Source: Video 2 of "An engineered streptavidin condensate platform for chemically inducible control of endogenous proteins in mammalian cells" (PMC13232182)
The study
The authors build synthetic condensates containing streptavidin and use CRISPR knock-in to add a short streptavidin-binding peptide (SBP) to proteins made from their own genes. Biotin also binds streptavidin, far more tightly than SBP does. They film what the tagged proteins do in live cells.

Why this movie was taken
It tests the system on an endogenous motor protein, the kinesin KIF5B. The cells are human HT-1080 cells with both KIF5B alleles tagged at the N-terminus with SBP-YFP. They were nucleofected with the condensate scaffold about a day before imaging, so not every cell need carry it. Panels, left to right: endogenous SBP-YFP-KIF5B (green), PB1-mCherry-streptavidin scaffold (magenta), merge. Fluorescence imaging used a 60× objective at 37 °C, one frame every 30 s, from -3 to 30 min on the printed clock. Biotin (2 mM) is added at time 0 and stays in the medium. Scale bar 10 µm.

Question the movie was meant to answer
Where is KIF5B relative to the scaffold, and does the distribution of either change after biotin, and if so how fast?

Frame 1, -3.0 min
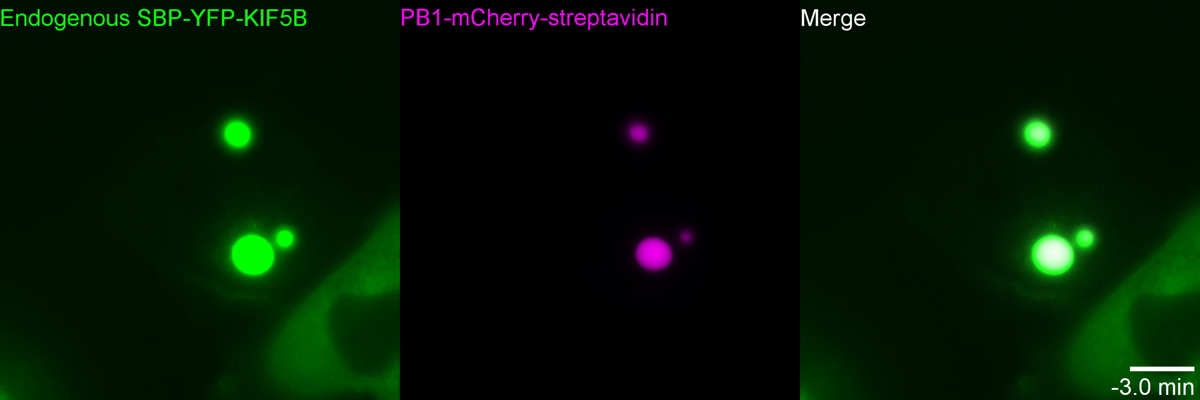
KIF5B is the heavy chain of kinesin-1, a dimeric motor that carries organelles and other cargo toward microtubule plus ends. From other work, much of it sits folded and autoinhibited in the cytosol until cargo or adaptors activate it. Here every KIF5B copy carries SBP-YFP at its N-terminus, next to the motor domain. The scaffold probably condenses because PB1 domains can polymerise and streptavidin tetramers cross-link the chains, giving a dense body full of SBP-binding sites. Biotin should take over those sites, so the experiment asks whether the motor is then freed and whether the condensate survives without it.

Before biotin, the central cell holds its KIF5B captive. Three round condensates, the largest about 5 µm across, contain both scaffold and motor, while the surrounding cytoplasm has only about a tenth of the neighbour's YFP. That neighbour, with no detectable scaffold, serves as an internal reference: its KIF5B is spread through the cytoplasm and excluded from the nucleus. The contrast suggests that the condensates have drained most of the soluble pool, rather than that this cell makes little KIF5B. The YFP rim beyond the scaffold need not mean a motor shell, since saturation and glare could widen so bright a signal. A faint, uneven wisp of YFP on one side of the largest body, facing the isolated one, is harder to explain as glare. It may be a little motor on nearby membranes or microtubules.

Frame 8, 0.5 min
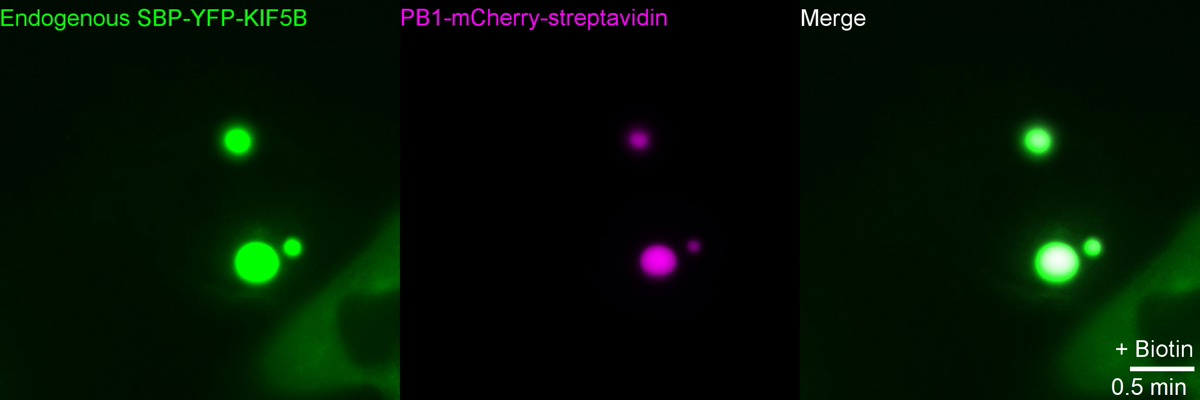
KIF5B is still held by the scaffold 30 s after biotin, with no detectable release yet. All three condensates remain rich in both proteins and the cytoplasm around them is still dark, the more sensitive readout because saturated YFP would hide a small loss from inside. Some lag is expected, since biotin must first enter the cell and the condensate. From other work, one SBP also grips streptavidin through two segments in two pockets, and leaves unaided with a half-time of roughly 14–23 min (PMC3712923). If biotin only waited for SBP to leave, release would therefore be slow; if it can invade one pocket while SBP is half attached, it could be much faster.

The three minutes before biotin give a baseline in which capture is stable and little motor leaks out. The faint wisp beside the largest body also persists. The condensates shift 1–2 µm in roughly the same direction while the neighbour's nucleus moves less, so the host cell or its cytoplasm is probably moving; this need not reflect motor activity. The adjacent large and small bodies stay round and do not fuse, although their spacing wanders between about 5.7 and 6.5 µm even while motor is captured.

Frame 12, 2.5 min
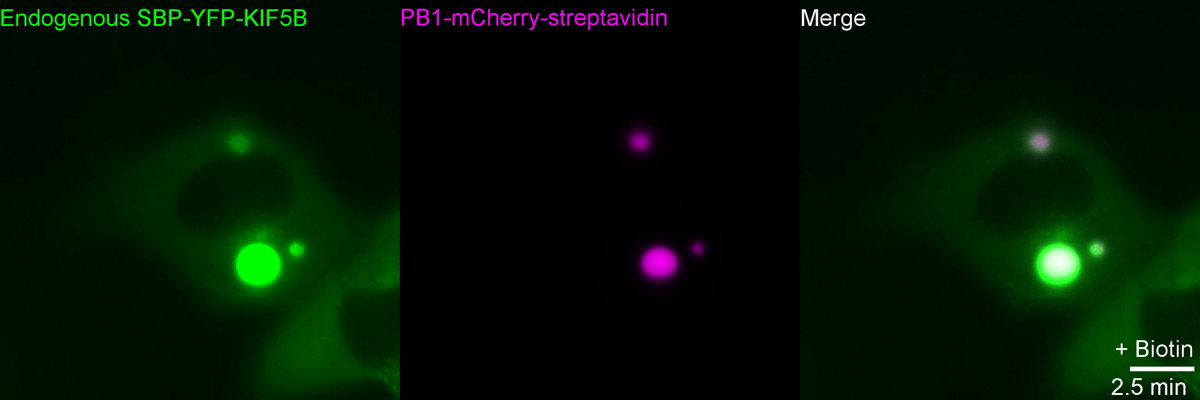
Biotin is now freeing KIF5B from the scaffold. After a lag of about 1.5 min, the motor fills the host cytoplasm by 2 min and brightens it further by 2.5 min, outlining a dark nucleus as in the neighbour. This supports the earlier inference that the condensates had drained the soluble pool.

The isolated condensate is still saturated with YFP at 2 min, but by 2.5 min it is only about three times brighter than nearby cytoplasm. A loss this fast does not fit biotin merely filling sites as SBP leaves, which would take many minutes. Biotin probably speeds the exit, for example by taking one of the two pockets that SBP bridges, and then blocks recapture; weaker SBP binding inside cells is another possibility. The smallest condensate keeps more of its motor, so emptying order does not simply follow size. The largest still looks full, but saturation could hide substantial loss. The scaffold bodies keep their size and mCherry signal, so they do not need bound motor to hold together.

The wisp between the largest body and the nucleus brightens, while YFP beside the body hardly changes. KIF5B is therefore truly enriched there, perhaps on perinuclear microtubules or membranes. Directed transport is not resolved; diffusion could explain the wider spread.

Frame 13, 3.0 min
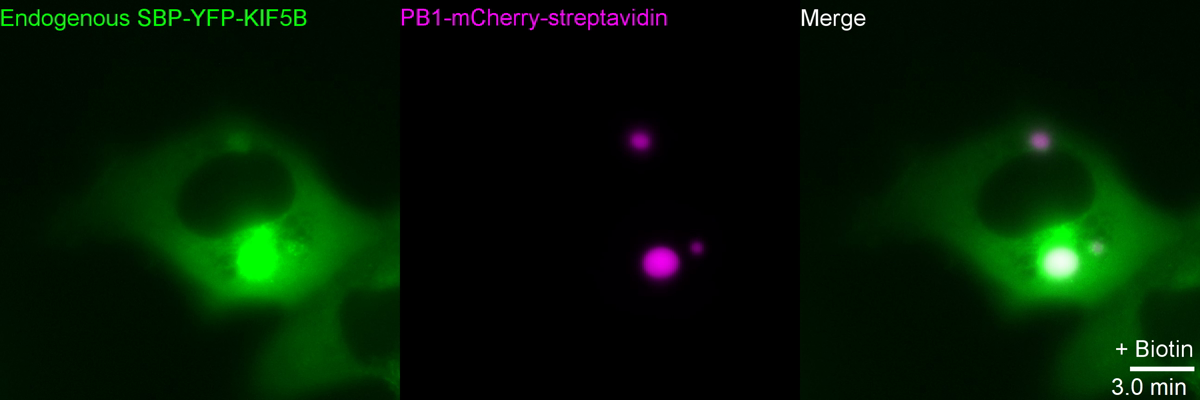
KIF5B now pours out of the largest condensate, the main store in this cell. In 30 s the host cytoplasm around the two clustered condensates more than doubles in brightness and overtakes the neighbour, which barely changes. Cytoplasm on the far side of the nucleus doubles too but is still about half as bright, so the motor floods out from a local source and has not yet evened out. Release is much faster than in the preceding minute, perhaps because biotin has now filled most of the free sites in this body. The local surplus over the neighbour probably reflects this uneven burst, though cell thickness or motor accumulated while captured could add to it.

The round YFP rim has broken into an irregular bright zone reaching the nucleus, much brighter on that side than on the others. This zone extends the wisp seen before biotin: freed motor may be binding nearby microtubules, perhaps around the centrosome, or membranes, on top of motor diffusing out. Movement along them is not resolved.

The smallest condensate has lost most of its motor, and small puncta appear around it. The isolated one is nearly level with the cytoplasm. All three scaffold bodies persist unchanged, so biotin evicts the client without dissolving its host.

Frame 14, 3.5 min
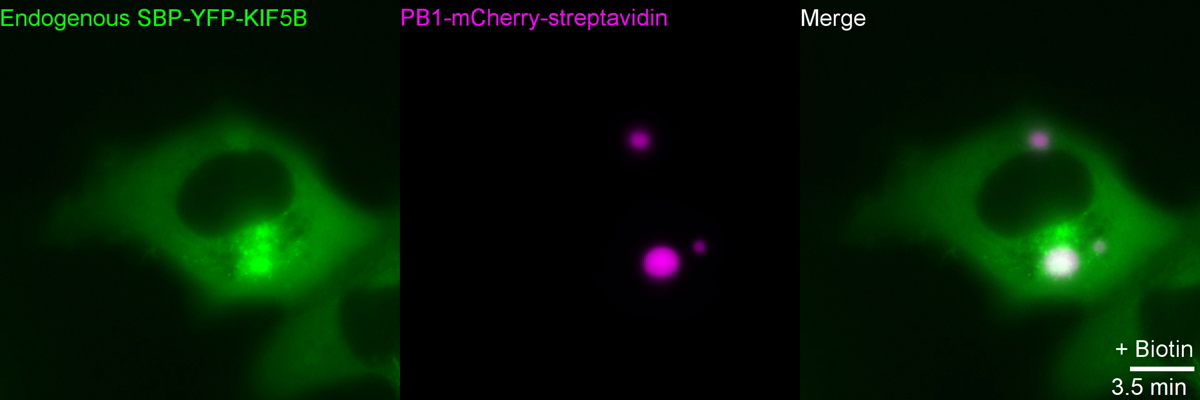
The largest condensate has now given up much of its KIF5B. Its saturated YFP disc shrinks in 30 s to a smaller bright core within a scaffold body of unchanged size and mCherry signal. The core may be motor deep inside that has not yet been displaced, or simply the thickest part of a sphere that is emptying throughout. The isolated condensate is now only about 30% brighter than adjacent cytoplasm, so the largest store is the last to empty. The far side of the host keeps brightening, so freed motor is still spreading away from its source.

With the glare reduced, the perinuclear KIF5B outside the scaffold resolves into clumps and puncta between the condensate and nucleus, with fainter dots scattered to either side. This favours motor on vesicles or other membrane cargo over a uniform coat on microtubules. Rab6-positive secretory vesicles from the Golgi are one candidate, since KIF5B carries them in other cells (PMC7710357). The wisp seen before biotin suggests that some of this material was already there while kinesin-1 was sequestered, though no organelle marker tests this. The patchy signal beside the smallest condensate looks like similar puncta on or around it. Outward transport is not yet resolved.

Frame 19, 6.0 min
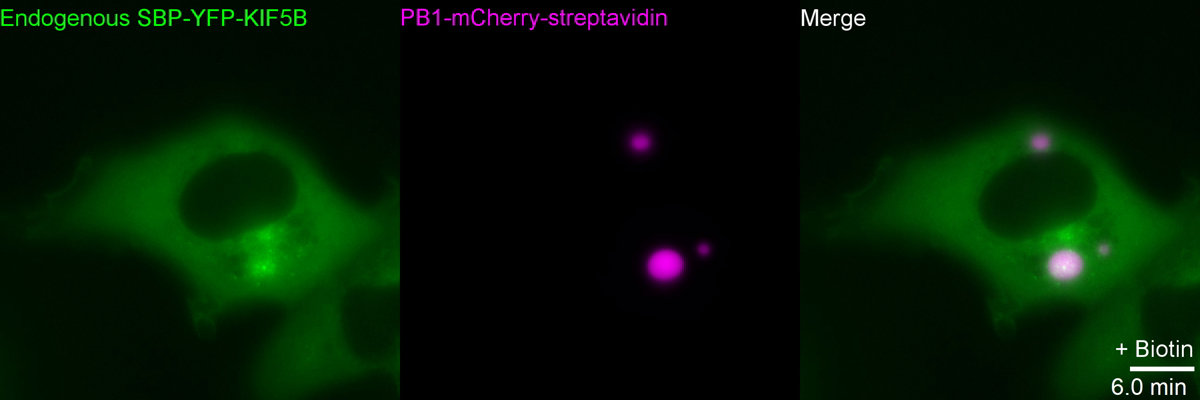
KIF5B release has passed its fast phase, and the freed motor is evening out through the host. From 3.5 to about 5 min the cytoplasm near the condensates dims by roughly 15% while the far side of the nucleus brightens by about 20%, against steady dimming in the neighbour. The near-to-far ratio falls from 2.0 at the burst to about 1.2 by 6 min. Crossing roughly 25 µm in two to three minutes fits diffusion of soluble motor, though transport is not excluded.

The largest condensate's saturated core is gone by about 4.5 min. From about 5 min its YFP stays near twice that of adjacent cytoplasm and dims in step with it, so further net release is small. All three scaffold bodies keep their size and nearly all their mCherry signal. What remains over the largest is grainy, with a bright spot, rather than a smooth disc: a residual fraction in the scaffold, possibly with membrane cargo at its surface.

The perinuclear clumps fade, and distinct puncta roughly halve in number, consistent with motor detaching or cargo dispersing, but no outward tracks are resolved.

At about 4–5 min, thin protrusions appear at the host's lower margin and far tip. Kinesin-driven membrane delivery could contribute, but ordinary edge motility explains them equally well, and released YFP has only just made these edges visible.

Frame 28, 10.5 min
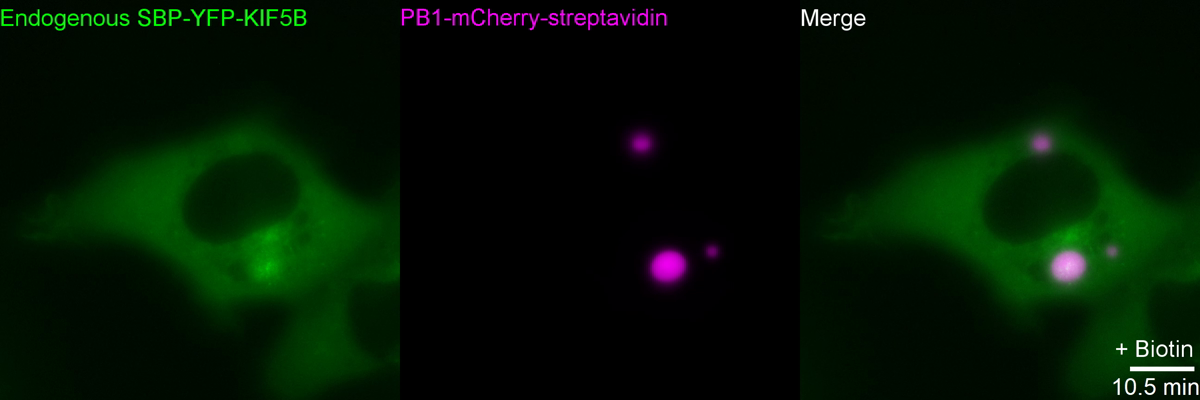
KIF5B has reached a near-steady distribution: most is soluble in the cytoplasm, with a small pool persisting beside the nucleus and over the largest condensate. Over 4.5 min the cytoplasm, this pool and the scaffold-free neighbour all dim by some 10–25%, so bleaching explains much of the loss and little releasable motor probably remains. The last near-to-far difference across the host almost disappears.

The YFP patch over the largest condensate is centred on the scaffold and stays about twice as bright as adjacent cytoplasm. The isolated and smallest bodies keep only a weak excess, under about a quarter. A small fraction retained by the scaffold, showing most where the body is thickest, fits this better than membranes that happen to overlie it. The pool beside the nucleus lies outside any scaffold and is more likely motor on membranes or microtubules.

Scattered puncta become sparser, consistent with dispersing cargo or motor detachment, though bleaching or focus could contribute. Two rounded KIF5B-poor areas beside the nucleus become clearer, probably vacuoles or other large organelles excluding soluble motor.

All three scaffold bodies persist; the smallest drifts slightly less than 1 µm farther from the largest without fusing. The lower-margin protrusion changes shape until about 8 min, then recedes, so it fits ordinary edge motility better than sustained motor-driven outgrowth.

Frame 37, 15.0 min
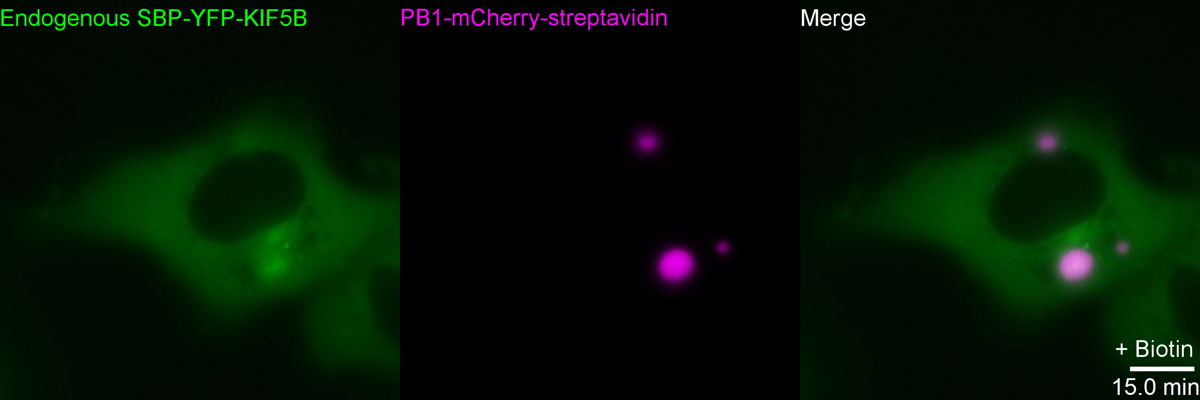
KIF5B stays in its released state: soluble motor fills the cytoplasm, and the perinuclear pool persists. The condensates do not recapture it, as expected while biotin occupies the streptavidin sites. Cytoplasmic YFP keeps dimming in the host, and the patch over the largest condensate dims in proportion, so bleaching or focus explains this better than further redistribution.

The bright spot over the largest condensate fades by about 13 min, leaving more even YFP there. This fits a mobile or out-of-focus cargo cluster lying on a weaker, evenly retained fraction. A punctum between the condensate and the nucleus, faint at 14 min, sharpens by 14.5 min and is brightest at 15 min. It is probably KIF5B on a vesicle, but it keeps its place beside the condensate to within about half a micrometre, so it is docked or paused rather than being carried away.

All three scaffold bodies survive without fusing. The largest and isolated bodies shift about 1 µm together with the host's nucleus. The neighbour retreats farther, its near edge by about 5 µm, so the two cells are moving separately rather than the whole field drifting. The smallest body still separates slightly from the largest. The host's far tip also fades and shortens, probably edge retraction.

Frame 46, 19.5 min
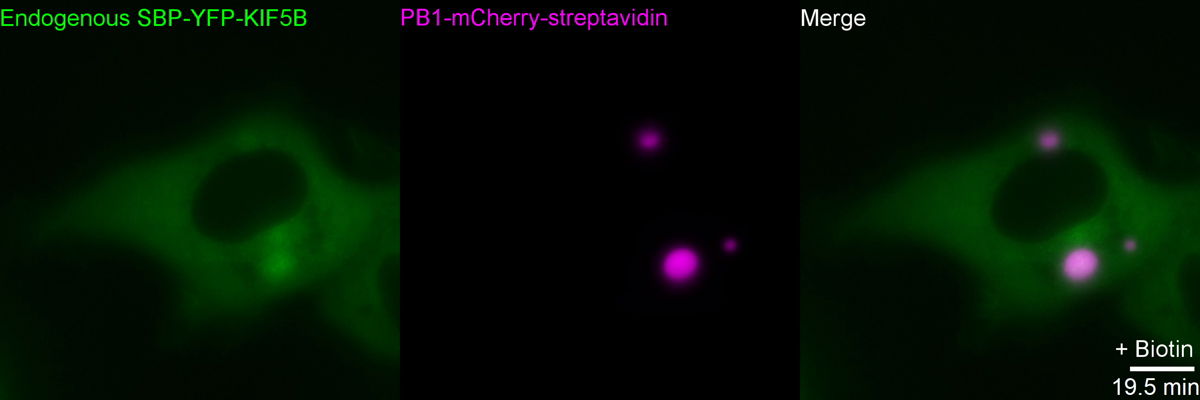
KIF5B remains released, and its most visible change is the fading of distinct puncta beside the nucleus. The compact punctum seen at 15 min stays in place beside the condensate and dims between 15.5 and 16.5 min, so it loses motor or leaves focus without visibly travelling. At 16 min a short, faint streak lies along the nuclear edge beside the perinuclear pool; it is not evident 30 s later and is too brief to show transport. From 17 min the pool looks smoother, though faint puncta still flash up in single frames until about 18.5 min.

A rounded YFP patch still overlies the largest condensate, although the nearby puncta have faded, and it keeps the same brightness relative to the cytoplasm. This supports a small retained fraction in that body; dense membranes above or below it could look the same.

The scaffold bodies remain intact and separate, with no recapture after almost 20 min in biotin. Cytoplasmic YFP dims further in the host, again favouring bleaching or focus over renewed motor redistribution. From about 16–17 min the host extends a new, ruffled protrusion from its lower margin, which is still there at 19.5 min. With the motor's distribution unchanged, ordinary edge motility is the simpler cause.

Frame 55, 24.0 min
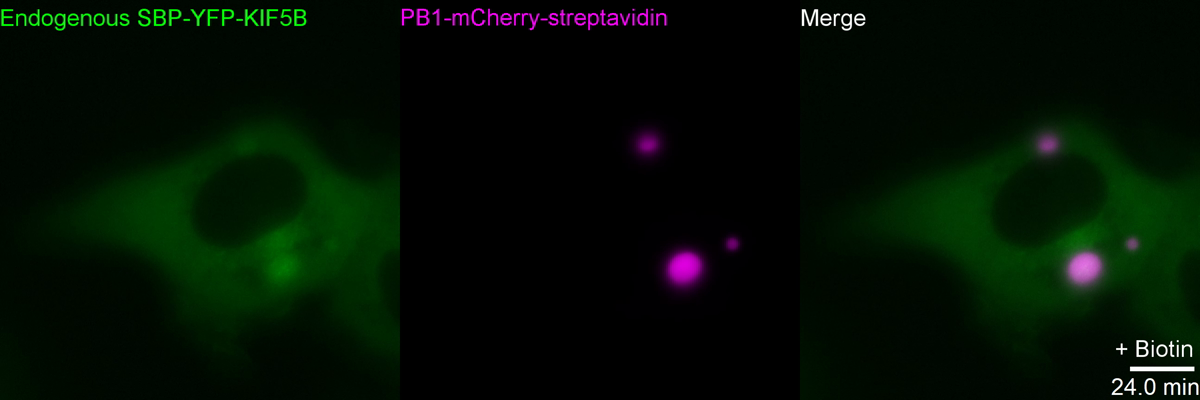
KIF5B stays at its released steady state, with soluble motor throughout the cytoplasm and a modest perinuclear pool that changes texture without producing a traceable punctum. If release or transport continues, it is too slow or too balanced to alter the overall distribution.

The rounded YFP patch over the largest condensate follows that body as it shifts by slightly under 1 µm, partly independently of the nucleus. This favours a small KIF5B fraction in or attached to the scaffold over unrelated membranes above it. Some SBP may remain bound where biotin has not replaced it, or motor may associate with the scaffold non-specifically. Bleed-through from mCherry is an unlikely source: YFP over this body has dimmed along with the cytoplasm while its mCherry has barely faded. In the paper's companion movie with SBP-YFP alone, emptied condensates of the same scaffold look darker than the cytoplasm.

All three scaffold bodies remain round and unfused, and the smallest stops separating from the largest. The protrusion at the host's lower margin keeps advancing, by roughly 2 µm, with ruffles clearest around 22–23 min. It is now a more sustained outgrowth than the one at 5–8 min, but nothing here ties it to the freed motor.

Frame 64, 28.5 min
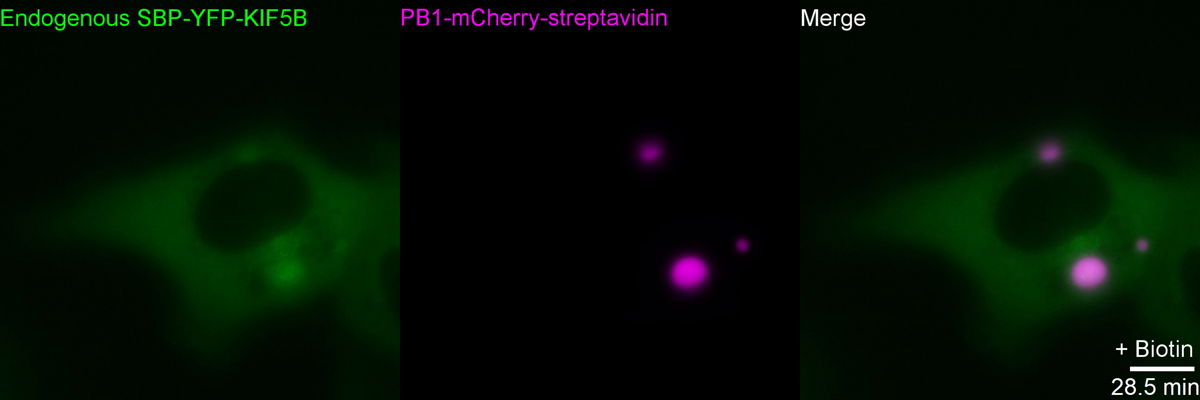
KIF5B remains in its released steady state almost 30 min into biotin: soluble motor fills the cytoplasm, the perinuclear pool is still weakly enriched, and no condensate recaptures it. With 2 mM biotin still present, freed SBP probably finds few open streptavidin sites.

The YFP patch over the largest condensate again moves with that body, but this time both shift about 1 µm together with the nucleus, so the movement adds little evidence for attachment. More telling is that faint YFP patches also coincide with the isolated and the smallest condensates, standing out more clearly as the surrounding cytoplasm dims. All three bodies are therefore slightly richer in YFP than their surroundings, whether or not they lie near the nucleus. This favours a small KIF5B fraction common to the scaffold over a pool specific to the perinuclear site.

The scaffold bodies stay compact and separate. The smallest resumes moving away from the largest, by about 1 µm, so its pause by 24 min was temporary. Cytoplasmic flow or contact with organelles could move it; directed transport by KIF5B is not shown. The host's lower-margin protrusion broadens into a lobe and persists.

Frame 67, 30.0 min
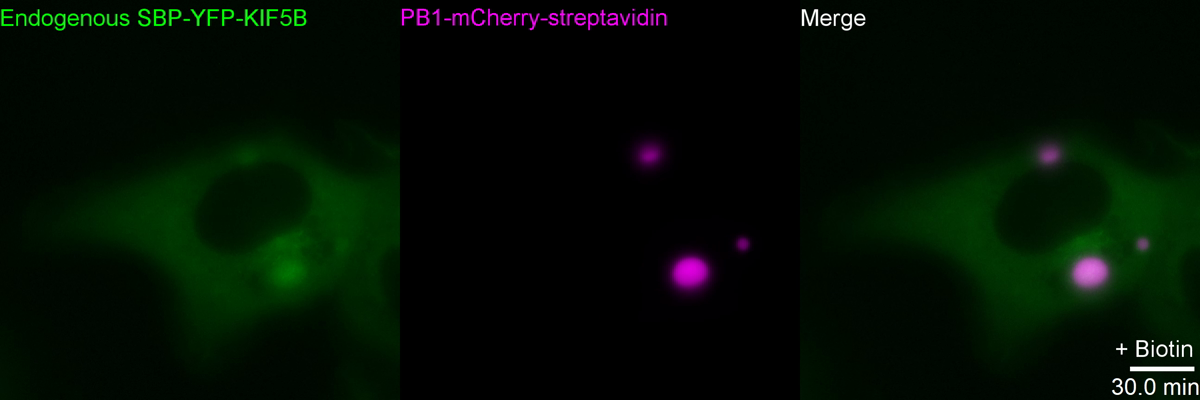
KIF5B ends the movie in its released state: soluble motor fills the host cytoplasm, and no condensate recaptures it. The perinuclear pool becomes slightly more sharply textured by 30 min, with short streaks between the largest condensate and the nucleus. Motor on membranes or microtubules could look like this, though a small focus change may contribute. Thin edge structures beyond the cell's upper margin also become clearer, but similar ruffles came and went there at 17–20 min, so they are probably moving membrane. No directed movement is resolved.

The three scaffold bodies barely move, and the smallest stops separating from the largest. YFP still coincides with all three, at about twice the adjacent cytoplasm over the largest and less over the others, so a small fraction of the motor appears to stay with the scaffold.

Overall, this cell switches from captured to mostly free KIF5B once: release appears about 1.5–2 min after biotin, the largest store bursts at about 3 min, and the motor evens out through the host by 5–6 min and then holds. The scaffold's persistence shows that biotin acts on the client's attachment, not on condensate assembly. Whether the freed motor resumes normal transport remains untested here.

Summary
KIF5B, the kinesin-1 motor, starts out captive. Its SBP tag binds streptavidin in scaffold condensates, so the motor concentrates in three bodies and the host cytoplasm has about a tenth of the YFP of a neighbour without detectable scaffold. Capture holds from -3 min to at least 0.5 min. Biotin binds streptavidin far more tightly. Individual bodies empty within about a minute, much faster than SBP leaves streptavidin unaided (half-time about 14–23 min; PMC3712923), so biotin probably speeds SBP's exit as well as blocking rebinding.

By 2 min KIF5B fills the cytoplasm around a dark nucleus. The isolated condensate empties first, mostly by 3 min, and the largest bursts at 3 min, flooding the nearby cytoplasm to twice the level on the far side. The motor then evens out across the host by 5–6 min, as diffusion would predict. Puncta and clumps beside the nucleus thin out, leaving a weak perinuclear pool. From 10.5 to 30 min the distribution holds, while YFP dims by roughly 40%, probably through bleaching since the scaffold-free neighbour also dims, even before biotin. The scaffold bodies persist throughout without fusing.

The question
The movie answers this clearly for this one cell. Before biotin, KIF5B colocalises with the scaffold (-3.0 and 0.5 min). Afterwards it moves to the cytoplasm: release is visible by 2 min, strong at 3.0 min and largely complete by about 5 min, with no recapture through 30 min. The scaffold stays condensed, apart from small shifts in position. Exact kinetics are only partly answered, because saturated YFP hides early loss and frames are 30 s apart. The stable baseline supports biotin as the cause, but no vehicle control is shown. Release is probably not complete: YFP stays centred on all three bodies, at about twice the adjacent cytoplasm over the largest. mCherry bleed-through is unlikely, because the same scaffold emptied of SBP-YFP looks dark in a companion movie. Resumed transport is not shown.

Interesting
1. Freed KIF5B appears in clumps and puncta beside the nucleus at 3–3.5 min, then these thin out. A faint wisp lies there even before biotin, so cargo may have gathered during capture and dispersed afterwards. I am fairly sure of the enrichment, but its identity is a guess. In the companion movie with labelled RAB6A, RAB6A puncta away from the central mass become several times more numerous after biotin, which makes Golgi-derived vesicles a good candidate. RAB6A and centrosome markers with this scaffold, faster imaging and nocodazole would test this.

2. The isolated condensate empties first, the smallest shortly after and the largest last, so size alone does not set the order. Larger bodies may hold more motor and allow more rebinding, and the smallest may receive motor from its large neighbour. The order is fairly sure, but saturation and three bodies in one cell limit the cause. Unsaturated imaging of many condensates, with FRAP and radial profiles, could separate these.

3. The smallest body moves from about 6 to 9 µm from the largest, centre to centre, mostly after release. Captured motor may have tethered both to microtubules, or flow and organelles may have pushed them apart. The separation is sure, but its link to release is weak, since the spacing already wandered by almost 1 µm before biotin. Track many pairs with and without biotin, using a rigor motor mutant and labelled microtubules.

